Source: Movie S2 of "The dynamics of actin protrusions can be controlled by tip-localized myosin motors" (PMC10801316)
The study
The authors express myosin-3A (MYO3A), a deafness-associated mutant of it, and chimeras carrying other myosin motors on the MYO3A tail in cultured cells, and ask how motor properties relate to the behaviour of filopodia (thin actin protrusions).

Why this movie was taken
It is the wild-type MYO3A example, the reference for the mutant and chimera movies. A live COS7 cell was transfected for about 24 h with human MYO3A lacking its kinase domain and carrying an N-terminal GFP tag. Green is GFP-MYO3A; actin and membrane are not labelled. Single panel, TIRF microscopy at 37 °C, one image per 10 s; full recordings lasted 20 min, but how much this clip covers is not stated, and no clock is printed. Video frames are repeated (234 frames, about 41 distinct). Red circles, line and number are an MtrackJ tracking overlay, not fluorescence. Scale bar 1 µm. The construct is not printed in the frames; it is taken from the caption and file order.

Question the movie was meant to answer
In a cell expressing wild-type GFP-MYO3A, how do the GFP signal and any filopodium at the cell edge change over time, and how fast does the tracked point move?

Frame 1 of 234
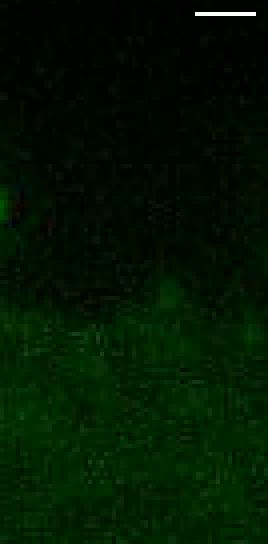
Myosin-3A is an actin motor that walks toward the barbed ends of filaments, which in a filopodium all point at the tip, where new actin subunits are added. From other work, its motor domain carries it outward, an actin-binding site in its tail helps hold it to the bundle, and it concentrates at tips and promotes filopodium formation and elongation. The kinase domain normally restrains the motor by autophosphorylation, so this kinase-deleted construct should be a persistently active version. Filopodium length reflects polymerization at the tip set against retrograde flow and disassembly, and the experiment asks how motor properties feed into that balance.

At this moment the cell margin is largely quiet. GFP-MYO3A fills the cell body close to the coverslip as a dim, diffuse pool, probably a mixture of soluble motor and motor bound to cortical actin. One small, slightly brighter cluster sits at a bump on the margin, with no protrusion visible beyond it; it could be motor gathering where actin barbed ends converge, or simply a thicker bit of edge. A brighter spot ahead of the margin, off to one side, is probably the MYO3A-loaded tip of another filopodium. Its shaft would be hard to see, because neither actin nor membrane is labelled.

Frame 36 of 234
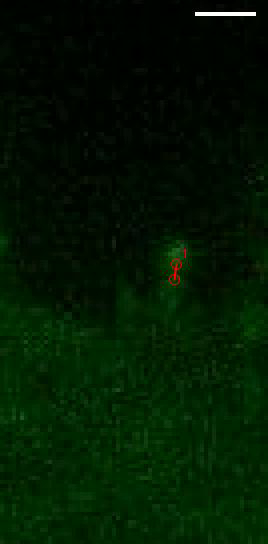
The small MYO3A cluster at the margin has become the tip of a growing filopodium, supporting the earlier guess that motor was gathering where barbed ends converge. The bump first sharpens into a faint spike; a compact GFP-MYO3A spot then forms at its end, advances and brightens, with a dim shaft trailing back to the cell. The tip moves out by roughly 0.7 µm in about a minute, or about 10 nm/s.

Actin assembly at the tip, outpacing retrograde flow, is the likely driver. MYO3A probably walks up the bundle and accumulates because it arrives faster than it leaves; in vitro, it moves actin at around 100 nm/s, well above this tip speed. Whether it also speeds elongation cannot be judged here, and with actin unlabelled, a cluster travelling along an existing shaft is not excluded.

The bright neighbouring tip shifts toward the cell and fades, consistent with retraction, although it lies partly out of view.

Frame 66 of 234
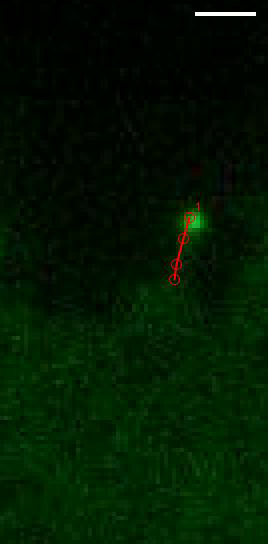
The filopodium keeps elongating, if anything slightly faster, and MYO3A becomes more concentrated at its tip. The tip gains about 0.6 µm in 50 s, near 12 nm/s, much more than the margin beneath it. That margin is not wholly still: beside the filopodium base it swells into a low bulge, probably a small local protrusion of the edge, while the tip pulls ahead to about 1 µm beyond it. Actin adds about 2.7 nm per subunit, so this pace means a net gain of only four to five subunits per second per filament, after any retrograde flow is subtracted.

The GFP-MYO3A spot tightens and brightens as it advances, while the faint signal along the shaft fades and the base stays labelled. Motor arrival probably still exceeds loss at the tip, perhaps with shaft-bound motors moving up into the cluster. Brightening could also come from the tip settling closer to the coverslip, and the shaft could lift out of the TIRF field. The tip's slight sideways drift suggests oblique growth or a pivoting shaft.

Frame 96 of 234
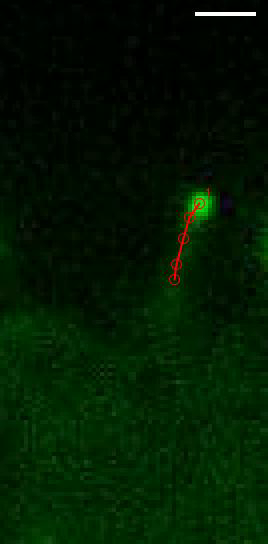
The filopodium is still growing, but at about half its earlier pace, while a pulse of MYO3A appears at its base and then along its shaft. The tip gains roughly 0.3 µm in about 50 s, or 5–6 nm/s, in small successive steps with no clear pause. Net actin addition has therefore fallen to about two subunits per second per filament. Slower polymerization or faster retrograde flow could explain this, and unlabelled actin cannot separate them.

Early in the interval GFP-MYO3A brightens sharply in the bulge of margin at the filopodium base. This patch fades within about 20 s as the shaft becomes faintly labelled, the shaft signal peaking roughly 30 s after the base. The tip cluster dims slightly at first and then brightens by about half. This order fits motors entering at the base and travelling outward, although a brief ruffle coming closer to the coverslip could make the base patch. Motor supply does not look limiting, since the tip gains MYO3A while growing slowly, so tip level and elongation rate do not simply rise together.

Late in the interval a separate MYO3A spot brightens at the edge of view, on the opposite side from the neighbouring tip seen at the start; it may be another filopodium.

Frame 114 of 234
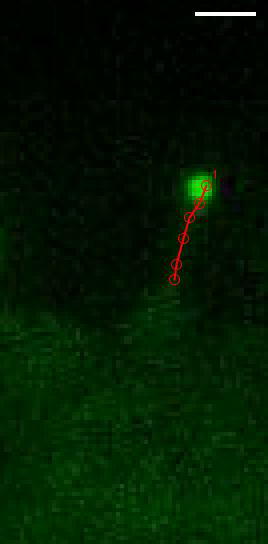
The filopodium has regained most of its earlier pace, so the slowdown was temporary rather than the start of a stall. Its MYO3A-loaded tip advances about 0.28 µm in roughly 30 s, near 9 nm/s, moving outward in every new image and ending nearly 2 µm from the cell margin. Net actin addition is back to about three to four subunits per second per filament, through faster polymerization, slower retrograde flow or both.

The tip cluster stays compact and bright while the shaft signal fades again, so MYO3A retention at the tip probably does not need a visibly loaded shaft. Sparse motors could still be arriving, or the shaft may have lifted from the coverslip. With tip signal similar at the end of the slow spell and during this faster growth, the amount of motor alone does not explain the pace. The tip swings slightly sideways and back, which fits a pivoting shaft.

The second neighbouring spot, which had brightened on the opposite side from the one seen at the start, fades almost completely, through retraction, motor loss or movement out of view.

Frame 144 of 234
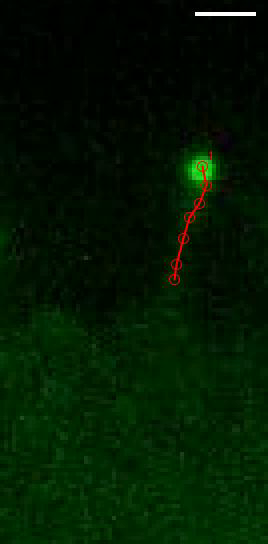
The filopodium keeps elongating but has slipped back to its slower pace, so the faster spell before this was a brief burst rather than a full recovery. The MYO3A-loaded tip gains about 0.3 µm in roughly 50 s, near 6 nm/s, and now sits about 2.2 µm beyond the cell margin. Growth is slow for about 40 s and picks up near the end, without retracting; however, single steps are close to the measurement limit.

Net addition is again about two actin subunits per second per filament. At this length, actin diffusion to the tip is unlikely to be limiting, so fluctuating polymerase activity or retrograde flow is more plausible, though neither is visible.

MYO3A at the tip rises modestly, by about a tenth or more, and most of the rise comes while the tip is moving slowly. Slower growth is therefore accompanied by gain rather than loss of motor, again separating tip load from pace. A faint tail of signal just behind the cluster midway through could be motors arriving or slipping rearward. The tip signal is now near the top of the display range, so small further gains in its core would be hidden.

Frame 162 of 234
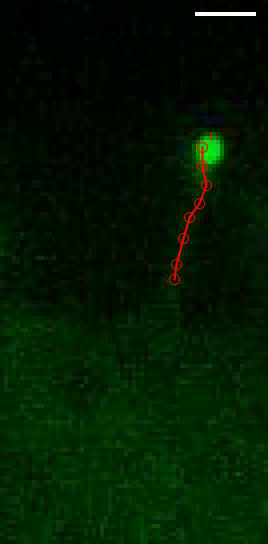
The filopodium speeds up again, back to about the pace of its first two minutes, while the amount of MYO3A at its tip stays nearly the same. The tip gains about 0.35 µm in roughly 30 s, or 11–12 nm/s: a first step of just under 0.1 µm, then two of about 0.13 µm each, leaving it roughly 2.6 µm beyond a nearly stationary cell margin. Net addition is therefore about four subunits per second per filament, so the longer shaft is not yet visibly limiting growth.

The GFP-MYO3A cluster ends more compact, with a brighter core. A short, faint tail lies behind it midway and shrinks as the core brightens, and the signal of cluster plus tail hardly changes. Motors already near the tip probably drew together, rather than many new ones arriving, although a tip settling closer to the coverslip could also sharpen it. Since a similar tip load was present during the slow spell just before, extra motor is an unlikely cause of this burst; faster polymerization or slower retrograde flow is more plausible. The tip also veers sideways, probably as the flexible shaft pivots or bends.

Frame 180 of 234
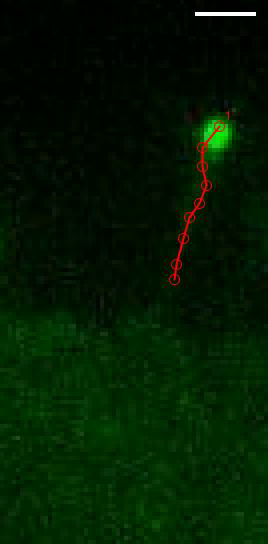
The filopodium keeps elongating, but the burst has eased while MYO3A stays concentrated at its tip. The tip gains about 0.28 µm in 30 s, near 9 nm/s, or three to four actin subunits per second per filament. It moves only about 0.05 µm in the first 10 s, then takes two steps of roughly 0.1 µm each, reaching about 2.9 µm beyond a nearly stationary margin.

The cluster is at least as bright during that slow first step as during the burst, so tip motor load and pace again do not move together. Since it first emerged clearly, the tip has averaged about 9 nm/s with no steady decline as the shaft lengthened, so actin supply is probably not yet limiting.

Faint GFP-MYO3A briefly appears along the upper shaft, then remains as a short tail behind the cluster. Motors may be arriving or slipping rearward, and images 10 s apart cannot give the direction.

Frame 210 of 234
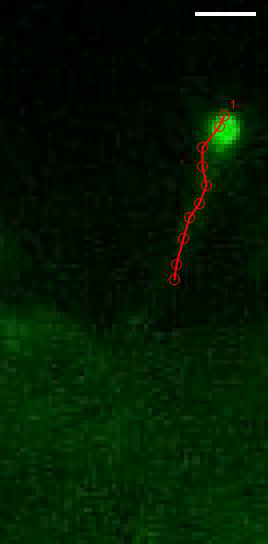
The filopodium has nearly stopped elongating, the clearest stall since it emerged, yet MYO3A stays concentrated at its tip. The tip gains only about 0.1 µm in the first 30 s, near 4 nm/s, then holds for an image and finally shifts sideways with a slight backward component. Meanwhile the faintly labelled margin at the filopodium base draws back by roughly 0.4 µm, or thins out of the TIRF field, so the tip ends a little over 3 µm beyond it. That increase in exposed length is retreat of the edge, not growth at the tip.

Actin assembly at the tip has probably fallen close to the rate of retrograde flow. Lower polymerase activity, some barbed-end capping or faster flow could each do this, and so could growing length. My earlier point that length was not yet limiting is therefore less secure, though one pause does not reverse it. The late sideways shift more likely reflects shaft pivoting or bending than retraction.

The cluster keeps its short faint tail and does not dim. Abundant tip MYO3A is thus not sufficient for steady elongation here, and its retention does not require ongoing fast growth, at least over tens of seconds.

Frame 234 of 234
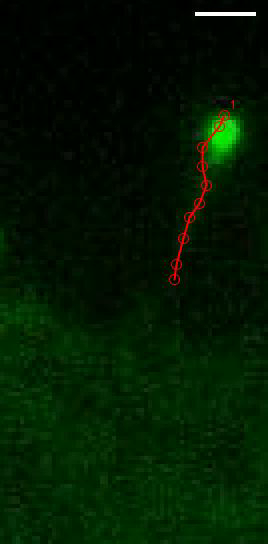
The filopodium remains stalled: over about 40 s the front of its MYO3A-loaded tip stays in place. This strengthens the earlier reading that tip assembly has fallen to roughly match retrograde flow. There is no clear retraction, and the shaft is probably held near balance, still about 3 µm from the margin.

Meanwhile the GFP-MYO3A cluster lengthens toward the cell over several images, most clearly in the last, so its centre slips back by about 0.1 µm although its front does not. Its total signal also rises by roughly 15%, so motors are probably still arriving and queuing behind a full tip, rather than only spreading backward. Rearward flow of actin-bound motors could add to this, and shaft tilt could look similar.

The cell edge is active elsewhere. A nearby stretch of margin pushes out by a few tenths of a micrometre and brightens with MYO3A before dimming again, while a faint streak of MYO3A appears briefly at the filopodium base, perhaps motors on its lower shaft.

Including the stall, the tip averages just under 7 nm/s since it emerged. MYO3A stayed at the tip through bursts, slowing and arrest, so its accumulation accompanies growth but does not by itself set the rate; this movie cannot show whether it is required.

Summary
MYO3A moves toward actin barbed ends, so in a filopodium it should collect where the filaments grow. At first (0 s), GFP-MYO3A was diffuse in the cell body, with a small cluster at a bump on the margin. By about 1 min this cluster had become the tip of a growing filopodium. The tip advanced at about 10–12 nm/s until about 1 min 50 s, then alternated between 5–6 and 9–12 nm/s until about 5 min. It then slowed and stalled, gaining only about 0.1 µm more before holding to the end (about 6 min 30 s). The tip finished roughly 3 µm beyond the margin. The margin swelled briefly at the filopodium base around 2 min and drew back there by about 0.4 µm during the stall.

Net actin assembly at the tip probably outpaced retrograde flow and then came into balance with it. The tip cluster brightened over the movie and stayed bright in the stall, so motor delivery probably exceeded loss for most of the time. Times assume 40 images at 10 s intervals.

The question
The movie partly answers it. GFP-MYO3A changes from a faint marginal cluster (frame 1) to a compact tip spot (frame 66) that advances and brightens (frames 144 and 180), then stalls and lengthens rearward (frame 234). Tip displacement is clear: about 2.7 µm over 390 s, or roughly 7 nm/s including the stall and about 9 nm/s before it. The tracked path is about 2.9 µm between its first and last marks, which are about 310 s apart, giving roughly 9.4 nm/s. Its last mark lies ahead of the spot centre, so it slightly overstates late progress, and no mark is added in the final minute of the stall.

Filopodium elongation is inferred, because actin and membrane are unlabelled. The speed is that of the tip cluster, not of individual motors walking. One filopodium without a control cannot show that MYO3A causes growth.

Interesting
First, the tip cluster gains signal while speed fluctuates and then drops, and neither burst of growth after 2 min comes with a matching jump in tip signal. Tip motor load may report accumulated delivery rather than assembly rate. Confidence is moderate, since height above the coverslip affects brightness and the core nears the top of the display range from about 3 min. Imaging tip intensity with a membrane reference and labelled actin across many filopodia would test it.

Second, the cluster extends toward the cell during the stall, over several images, while its front stays put and its total signal rises. Motors could be queuing behind a full tip, with some riding rearward on flowing actin once assembly slows. Confidence is low, because shaft tilt could look similar. Single-molecule tracking with actin speckles, or photobleaching of the tip, would separate these.

Third, around 2 min a patch of MYO3A brightens at the filopodium base, the shaft becomes labelled about 30 s later, and the tip brightens by about half. This could be a pulse of motor loaded at the base and carried outward. Confidence is low from one event, since a ruffle near the coverslip could make the patch. The cell body does not dim overall, so marked bleaching or depletion of the motor pool is unlikely. Photoactivating MYO3A at the base, with a membrane marker, would test it.

